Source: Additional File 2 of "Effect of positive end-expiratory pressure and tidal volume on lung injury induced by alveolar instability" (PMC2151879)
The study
The authors use in vivo microscopy in anaesthetised, mechanically ventilated Yorkshire pigs to watch alveoli just under the lung surface, and test how tidal volume (size of each breath) and positive end-expiratory pressure (PEEP) affect alveolar mechanics and lung injury.

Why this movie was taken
It is the treated-lung example, paired with a normal-lung movie (Additional File 1). The detergent Tween-20 was instilled through the windpipe to deactivate surfactant, as a model of acute respiratory distress syndrome. The chest is open, and a coverslip head with gentle suction holds the surface of the right diaphragmatic lobe under an epi-illumination microscope. Single panel, real-colour video, no fluorescent marker; the paper describes each sphere in the companion movie as an individual alveolus. The ventilator delivers repeated breaths during filming; the settings for this clip, its frame interval and its scale are not stated.

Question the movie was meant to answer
How do the size and shape of individual subpleural alveoli behave over the breathing cycle in the Tween-treated lung?

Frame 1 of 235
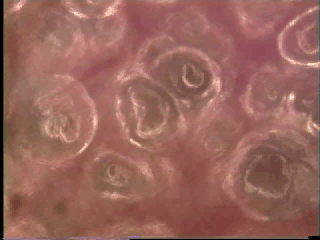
The outermost air sacs of a living pig lung lie just beneath the pleura here, each a gas-filled alveolus bounded by a thin, capillary-rich wall. Light reflecting where gas meets wet tissue probably outlines the inflated alveoli, while blood in the capillaries and larger vessels tints the tissue between them. In a healthy lung, surfactant from type II cells lowers surface tension most strongly as alveoli shrink. Together with the elastic pull of shared walls, this keeps neighbours open, and other in vivo work finds that their size changes little during a breath. Tween-20 disrupts that film, so surface tension should now favour closure at low pressure and make reopening depend on higher pressure. The breaths to come test whether individual alveoli stay stable or swell and collapse.

Aeration is already uneven: rounded, gas-filled alveoli of quite different sizes stand apart, with broad, blood-rich, apparently airless tissue between many of them, rather than the close packing expected of healthy subpleural lung. Only a few, such as the central pair, press against each other along a common wall. The intervening tissue probably contains collapsed or flooded alveoli, though one still frame cannot distinguish these, nor show the phase of the breath or whether any alveolus is unstable.

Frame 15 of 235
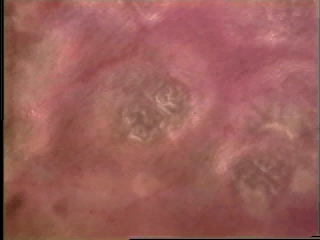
The treated alveoli are unstable: within one apparent breath they swell, then most close. Inflation first enlarges the open alveoli and fills others in tissue that looked airless, notably at the lower left, so some of that tissue was recruitable rather than permanently airless. The lower-right alveolus also gains a broad side lobe within one frame. As the lung deflates, the late openers fade early. The alveolus below the central pair loses its rim next and the side lobe vanishes in a single frame; the large left-hand alveolus shrinks but keeps a rim for another frame or two. The central pair and the lower-right alveolus persist only as small, crumpled remnants in blood-rich tissue.

Probably, with surfactant disabled, surface tension stays high as each alveolus shrinks. The inward pressure rises as its radius falls, so closure feeds on itself once airway pressure drops too low, and closed neighbours offer little outward tethering. Shifting foam or fluid could contribute. Defocus may soften outlines, but the survivors keep crisp creases while alveoli around them vanish, favouring real loss of gas.

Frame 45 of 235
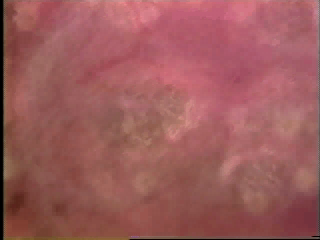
The lung now rests in what is probably the end-expiratory pause: the closed alveoli stay closed, and the survivors persist as small folded remnants. The last of the fast closure finishes in the first few frames, when the pale margin of the large left-hand alveolus fades into blood-rich tissue. After that the central pair hardly changes for the rest of the interval. Its folds blur and then sharpen again into nearly the same pattern about every seven frames, so the dim patch at the end is one phase of this flicker rather than further emptying. The lower-right remnant flattens early and then also holds.

This fits an early, surface-tension-driven collapse that leaves a little trapped gas in the survivors. The regular flicker is too fast for the ventilator and is probably the heartbeat nudging the tissue slightly in depth. No alveolus reopens, so at this low volume the tissue shows no sign of recovering by itself; reopening probably awaits the next inflation.

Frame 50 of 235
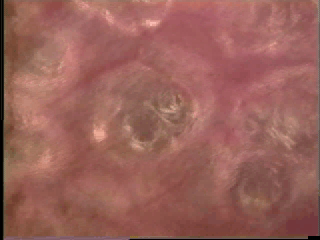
The next inflation has begun, and the lung starts reopening in sequence, supporting the idea that closed alveoli were waiting for pressure. At first only the survivors respond: the central pair regains a few sharp folds while the surrounding tissue barely changes. Recruitment then speeds up. The pair rounds out and its shared wall reappears, the lower-right alveolus regains a circular outline, and pale margins or folds return at the top, the upper left and the right. The large left-hand alveolus is still a diffuse pale area without a rim, and the tissue below the pair still looks airless.

Survivors probably lead because their remaining gas gives incoming air a larger radius to push against, whereas sealed alveoli or their airways must first be forced open against high surface tension. Once some open, their walls may tug neighbours outward. Sharper focus may exaggerate the change, but the vessel beside the pair moves little, so sliding tissue alone is unlikely. Such repeated peeling and stretching of walls could injure the epithelium, though no injury is visible here.

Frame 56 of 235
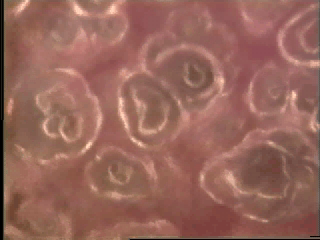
The closed alveoli now reopen, showing that most of the collapse is reversible within one breath. The central pair inflates steadily, its crumpled folds giving way to smooth, rounded walls. An alveolus at the upper right acquires a sharp rim early, and the one below the pair emerges gradually. The large left-hand alveolus stays indistinct behind a faint, slowly advancing edge, then gains a broad rim within one frame step. The lower-right alveolus expands late, adding its side lobe in a single frame as spaces along the bottom begin to appear.

The alveolus below the pair closed before the left-hand one in the first breath and now fills before it, so reopening does not simply reverse closure. Probably each has its own opening pressure, set by local surface tension, liquid plugs and tethering; the abrupt steps fit a seal giving way, although movement into focus could sharpen them. The smooth inner loops may be reflections from curved wet surfaces rather than separate alveoli. Blood-rich tissue still separates many alveoli, so recruitment remains incomplete.

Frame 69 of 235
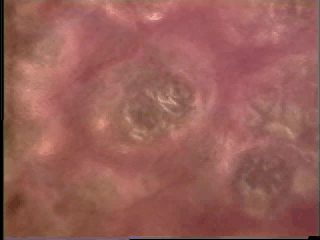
The lung completes a second recruitment-collapse cycle: inflation peaks near the middle of the interval, then the alveoli close in a staggered order. At the peak, the alveoli along the bottom and lower left gain clear rims and the central pair's shared wall is stretched straight. These late openers are the first to fade. The alveolus below the pair goes next, and the lower-right alveolus drops its side lobe within one frame, while the large left-hand alveolus keeps a softening rim until near the end. This repeats the first breath's closing order.

The central pair and lower-right alveolus again survive as shrunken remnants, their smooth walls buckling into fine folds as gas leaves. The repeated survival of the same alveoli suggests that stable local differences, probably in residual surfactant, liquid or tethering, set closing pressure. Some blurring may be defocus, but the remnants stay textured while their neighbours disappear.

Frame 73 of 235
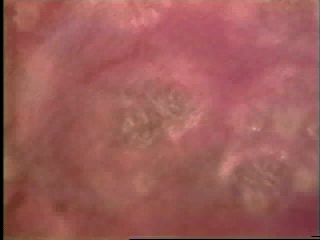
The lung reaches the low-volume end of this second deflation: the last open alveoli close and the survivors crumple further, repeating the fast-then-slow course of the first breath. Most of the loss comes early, as the large left-hand alveolus loses its pale rim and the blood-rich tissue beside it broadens. The folded alveolus on the right then fades. The central pair shrinks into two dim, wrinkled patches, while the lower-right alveolus first creases sharply, then flattens and loses contrast.

Creases persist in the survivors as deflation slows, so they are probably not just a sign of rapid recoil; more likely, walls stretched at inflation have excess area at low volume and buckle around residual gas. The redder tissue probably reflects collapsed walls stacking together, perhaps with capillaries refilling as alveolar pressure falls. Slight defocus may contribute, but the vessel beside the pair remains recognisable.

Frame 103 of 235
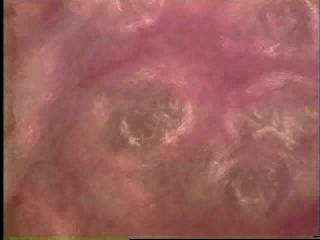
The lung sits closed through nearly all of this interval, then the third inflation starts to reopen alveoli at its very end. During the pause no closed alveolus regains a rim. The central pair's remnants keep the same fold pattern, which blurs and sharpens about every seven frames without gaining volume; this is probably small movement with the heartbeat, so residual gas seems to be held rather than redistributed.

Reopening soon goes beyond this flicker. The pair darkens and expands inside a bright, creased margin, the lower-right alveolus regains a rounded outline, and the upper-right alveolus and its neighbour below become sharply textured, all within the last two or three frames. The large left-hand alveolus and the tissue below the pair lag again. This recurring order supports site-specific opening pressures. The creases suggest the walls are only partly unfolded.

The vessel beside the pair holds its place, so sliding tissue alone is unlikely to explain the change.

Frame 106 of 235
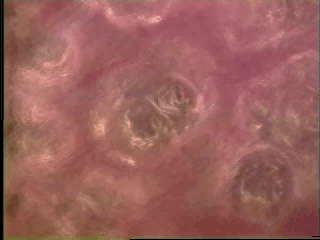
The third inflation now recruits the lagging alveoli, so the wave of reopening spreads from the survivors to tissue that stayed closed longer. Along the left side, two gas-filled spaces begin to emerge: the upper one gains a pale edge that sharpens, while the large one below it remains a diffuse pale area with only a faint boundary. A pale crescent just below the central pair, and folded texture where the next alveolus down lies, come last. Because the left side fills over several steps, this breath gives less support to my idea of a single seal giving way there; airways or liquid films may be peeling open progressively, though movement into focus could contribute.

The survivors unfold rather than simply enlarge. The pair's dark core grows little, but its shared wall reappears as taut strands and a wider pale margin spreads around it, while the lower-right alveolus becomes rounder and sharper-rimmed. Probably, gas entering neighbours restores outward tethering on these walls. Blood-rich tissue still separates many spaces, so recruitment remains incomplete.

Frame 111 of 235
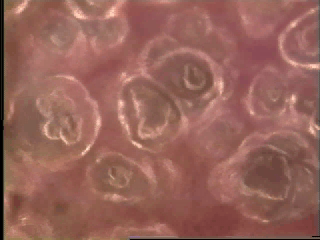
The third inflation now fills the lung's late alveoli after its early ones have largely unfolded. The central pair's creases smooth out first, giving rounded rims and a taut shared wall. The alveolus below the pair and the upper-right one then define their margins, followed by smaller spaces at the upper left and right. The large left-hand alveolus expands last: a faint outer contour advances slowly for several frames, then its rim sharpens and most of its growth comes in the final two. By then the pair barely grows, so early alveoli probably approach their stretch limit while newly opened ones take more of the gas.

This late acceleration resembles the second breath and keeps the seal-release idea alive. The contour seen beforehand shows, however, that filling was already under way, and part of the sudden rim may be the wall coming into focus. Blood-rich tissue still lies between the reopened alveoli, so recruitment appears substantial but incomplete.

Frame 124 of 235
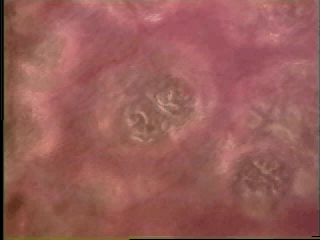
The third inflation peaks, holds, then gives way to a third rapid collapse. The last recruits open along the bottom and lower left, while the lower-right alveolus gains a broad lobe within one frame step. I suggested early alveoli were near their stretch limit; this one may not be, unless the lobe is a newly opened neighbour.

At the plateau, the open alveoli barely change, so instability appears when pressure presumably falls. The last recruits along the bottom disappear first, the alveolus below the pair fades next, and the side lobe follows within a frame or so, again in a single step. The large left-hand alveolus shrinks but keeps a rim a little longer, repeating the second breath's order. Closing pressures therefore seem to be properties of each site, probably set by residual surfactant, liquid and tethering.

The pair and lower-right alveolus survive again, their walls crumpling progressively around residual gas. Fine wrinkles line the pair's shared wall while its rim is still rounded, consistent with slack preceding full shrinkage. Defocus may hide some faint rims.

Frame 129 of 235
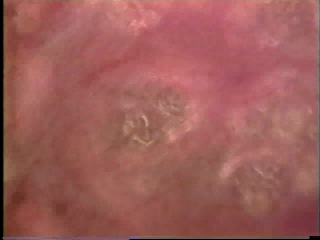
The lung reaches the low-volume end of its third deflation, again losing gas fast and then slowly. Within the first two frame steps, the large left-hand alveolus loses its pale inner rim and merges into blood-rich tissue, and the last pale margin below the pair dissolves. The creased alveolus on the right then fades to a mottled patch, and little else closes. Three breaths with similar late losses suggest that closing pressures are reproducible from site to site.

The survivors continue to deflate, but unevenly. In the central pair, the upper member loses its rounded rim and the shared wall becomes indistinct, while the lower keeps sharp folds that rearrange as it shrinks. The lower-right alveolus's dense creases thin out as it flattens. Even adjoining alveoli may therefore hold gas differently, probably through local differences in surface film or liquid.

The pair's lower member keeps crisp creases while nearby rims disappear, so general defocus is unlikely to explain the closure, although a local depth shift could contribute.

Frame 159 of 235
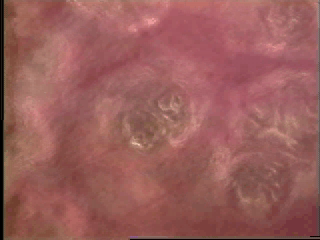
The lung stays closed through most of this interval, then the fourth inflation begins in the last four or five frames. During the pause no closed alveolus regains a rim. The central pair's V-shaped fold repeatedly loses definition and returns almost unchanged, about every seven frames, so the remnants appear to hold their residual gas; the rhythm suggests small reversible movements transmitted from the heartbeat.

When pressure presumably rises, the survivors respond first, the pair's folds sharpening within a darkening core. The upper-right and right-hand alveoli regain folded texture a frame later, and the lower-right alveolus rounds out while still creased. The left side then pales diffusely without forming rims, and the tissue below the pair still lacks a clear edge. This order matches earlier inflations and again points to site-specific opening pressures, although movement into focus could exaggerate the change.

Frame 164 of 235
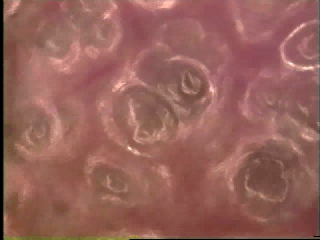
The fourth inflation recruits closed alveoli across the field, and the survivors again lead. The central pair first enlarges while still creased, then its lower member rounds out and the shared wall draws into a taut line; the lower-right alveolus gains a full rim over the same steps. The alveolus below the pair emerges next, ahead of the large left-hand one, repeating the third breath's late order of filling. Thin-walled lobes then appear above the pair.

The left-hand alveolus passes from a faint pale area to a double contour, a firm inner arc within a fainter outer edge that advances a little each frame. That favours progressive peeling or filling over a single seal release so far, although rising into focus could add to it, and its expansion is not yet complete.

Blood-rich tissue narrows between the expanding alveoli, probably as collapsed walls unfold and gas replaces airless tissue, but broad bands remain.

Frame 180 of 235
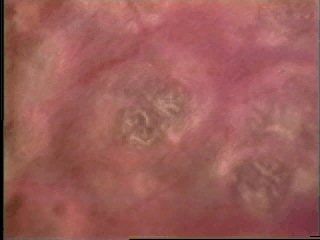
The fourth breath peaks and collapses, with the same survivors and the same selective losses as before. Early in the interval the large left-hand alveolus speeds up, its outer rim sharpening and moving outward mostly over two frames before it slows. The lower-right alveolus regains its side lobe, and the lower-left and bottom alveoli open last. The pair's lower member elongates rather than widens, perhaps constrained by its expanding neighbours.

The last recruits fade first as deflation starts. Then the lobe and the alveolus below the pair go, while the left-hand alveolus shrinks but briefly keeps a rim. It is therefore later than the one below in both filling and closing, as in the second and third breaths. That suggests gas moves slowly through a narrowed or liquid-lined airway, though different opening and closing pressures remain possible.

The pair and lower-right alveolus crumple around residual gas, and blood-rich, apparently airless tissue again surrounds them. Softening focus may hide faint rims.

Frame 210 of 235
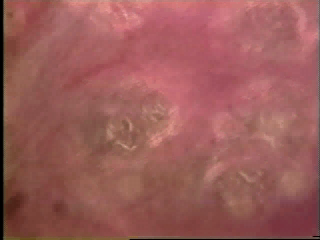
The lung finishes its fourth collapse and then stays closed, so low pressure again brings no spontaneous reopening. The fast phase ends first: the large left-hand alveolus and the pale space at the lower left merge into blood-rich tissue. For the rest of the interval, no closed alveolus regains a rim.

The survivors keep roughly their size through the pause. The central pair's folds soften and sharpen repeatedly into almost their earlier pattern, supporting retained gas over steady emptying. The final sharpening goes further: the pair's folds and the texture at the upper right become crisper together, one breath-length after the last onset, so this is probably the start of the next inflation. Small pale, rounded patches below the pair and beside the lower-right alveolus also persist, so tissue I called airless may hold a little trapped gas.

Midway, the alveoli and vessel shift sideways together by about 4% of the field width and stay there, while dark spots at the lower left do not move. The tissue has probably slipped under the coverslip or the view has moved; this is not breathing. Those spots are probably on the optics, since the normal-lung movie shows them in the same place.

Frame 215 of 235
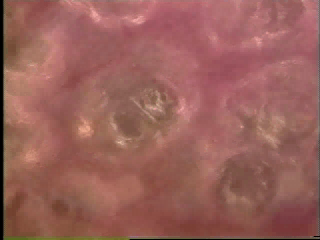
The fifth inflation reopens the lung, starting gently and then gathering pace. For the first frames the central pair's folds stay crisp and the upper-right and right-hand alveoli regain folded texture, while the left side has barely changed. Diffuse pale areas then spread along the left and the lower-right alveolus darkens and rounds out, still without firm rims on the left. The survivors and the upper-right alveolus therefore lead again, as in earlier breaths.

The pair opens unevenly. Its lower member darkens and smooths into a rounded space while the upper stays wrinkled, and their shared wall tightens into a straight strand. Local surface film or liquid probably makes one wall easier to unfold. A broad arched margin forms around the right-hand alveolus. Below the pair, a pale patch widens without a firm rim, so reopening there remains incomplete.

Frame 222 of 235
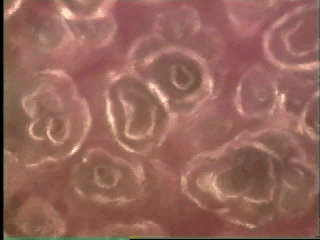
The fifth inflation repeats the familiar recruitment sequence. The central pair unfolds first, the upper-right alveolus closes its rim next, and the alveolus below the pair fills ahead of the large left-hand one. That left-hand alveolus goes from a faint advancing edge to a firm rim over several steps, with the fastest growth near the end, which favours progressive filling. Bottom and lower-left alveoli open last.

The lower-right alveolus changes abruptly: after slow growth, a broad, scalloped lobe appears within one frame step, as in earlier breaths. Its scalloped outline and a partition on the other side suggest that a closed neighbour popped open, more than that one wall stretched.

The pair's creases disappear and its shared wall straightens as outer rims sharpen, probably as gas pressure and reopened neighbours pull slack walls taut. Its lower member, smooth at first, wrinkles again briefly before smoothing for good, so unfolding is not strictly one-way. Blood-rich tissue still separates many alveoli.

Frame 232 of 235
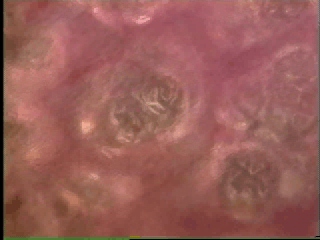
The fifth breath holds briefly at its peak, then the lung collapses, repeating the fast, staggered closure of earlier breaths. Open alveoli stay nearly constant during the hold. As deflation starts, the central pair's taut shared wall wrinkles and its rims roughen before it shrinks much, again suggesting that falling pressure first slackens the walls. The bottom and lower-left alveoli fade next, followed by the one below the pair; the large left-hand alveolus keeps its rim longest, losing it only at the end and leaving a diffuse pale margin.

The lower-right alveolus loses its side lobe within one frame step, leaving a rounded, creased survivor. This lobe has both appeared and vanished abruptly in every breath, supporting a neighbour that snaps open and shut, and as before it outlasts the bottom alveoli.

The pair ends as crumpled remnants in blood-rich tissue. Probably, with surfactant disabled, each site closes at its own pressure; depth shifts may exaggerate some losses.

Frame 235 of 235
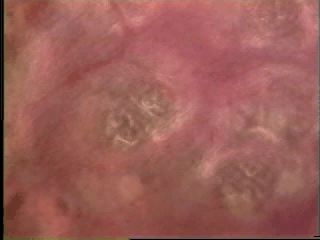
The lung is well into its fifth collapse, fast and then slowing, but the film stops before the collapse is complete. In the first step the last small pale spaces around and below the central pair flatten out and the right-hand alveolus loses its rim, leaving mottled folds. Pale margins on the left linger two steps more before merging into blood-rich tissue. As the space at the top closes, a branching vessel shows more clearly beside it, while the vessel beside the pair holds its place, which favours gas loss over tissue simply sliding away.

The pair keeps much of its fold pattern as it shrinks, settling toward the arrangement seen in earlier pauses, and the lower-right alveolus flattens until its creases fade. Both probably retain some gas.

Across five breaths, many alveoli close and reopen while a few survivors crumple and unfold. High surface tension after surfactant loss is the likely driver, and cyclic wall strain a plausible route to injury, though no injury is visible here.

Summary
Alveoli stay open when airway pressure and the pull of shared walls outweigh surface tension, which surfactant normally lowers. Tween-20 was given to disable surfactant, and here many subpleural alveoli open and close with each breath. Times are frame numbers, as the frame interval is not stated.

The lung goes through five deflations, each about half complete near frames 11, 66, 120, 176 and 230, and the film stops before the fifth ends. Inflations begin near frames 48, 102, 156 and 210, so one breath lasts about 54 frames, and most alveoli stay closed for roughly half of it. The central pair and lower-right alveolus usually unfold first. The alveolus below the pair follows, then the large left-hand one, with bottom and lower-left alveoli last. Open alveoli change little at the peak. On deflation the last recruits close first, then the alveolus below the pair, then the left-hand one, leaving crumpled survivors in blood-rich tissue. No closed alveolus reopens during the pauses; the survivors' folds only flicker about every seven frames, probably with the heartbeat. Probably each site has its own opening and closing pressures, set by surface film, liquid and tethering.

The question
The movie answers this clearly in qualitative terms. Alveoli in the treated lung are unstable: many swell and then lose their visible gas space in every breath, while a few survive by shrinking from smooth, rounded sacs to wrinkled remnants. Frames 6, 61, 115, 170 and 225 show them inflated; frames 40, 85, 140 and 195 show the same field collapsed. Frames 48–56, 102–112, 156–167 and 210–222 show reopening. In the companion normal-lung movie, closely packed alveoli breathe at the same rhythm and stay open throughout, with little change in outline.

The cause and amount are only partly answered. The contrast fits surfactant loss, and Tween-injured rat lungs behave similarly (PMC4480795), but this is one field of each. Without scale, pressure trace or depth, the movie cannot give volumes or fully separate collapse from flooding or movement out of focus.

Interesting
1. The central pair crumples into nearly the same folds in each completed collapse, with a bright V-shaped crease in frames 41, 89, 142 and 195. Walls may have preferred crease lines, where strain could concentrate. The repetition is secure, its cause and consequence uncertain; test by tracking creases in depth-resolved images, then staining for epithelial damage.

2. The large left-hand alveolus fills later than the one below the pair in every complete inflation, yet also closes later in all five deflations. A narrowed or liquid-lined airway could delay gas both ways, or the two sites could differ in opening and closing pressure; in lavaged rabbit lungs, opening and closing times and pressures vary widely (PMC7895928). The order is fairly secure, the cause uncertain; very slow pressure ramps should abolish an airway delay but keep threshold differences.

3. The lower-right alveolus gains and loses a scalloped side lobe within one or two frames in all five breaths (for example 55–56 and 65–66), while the left-hand one shows a faint edge advancing over several frames before its rim sharpens. A neighbour may snap open, whereas other sites peel or fill progressively. Timing is well supported, mechanism only moderately; test with high-speed optical coherence tomography and synchronised airway pressure.

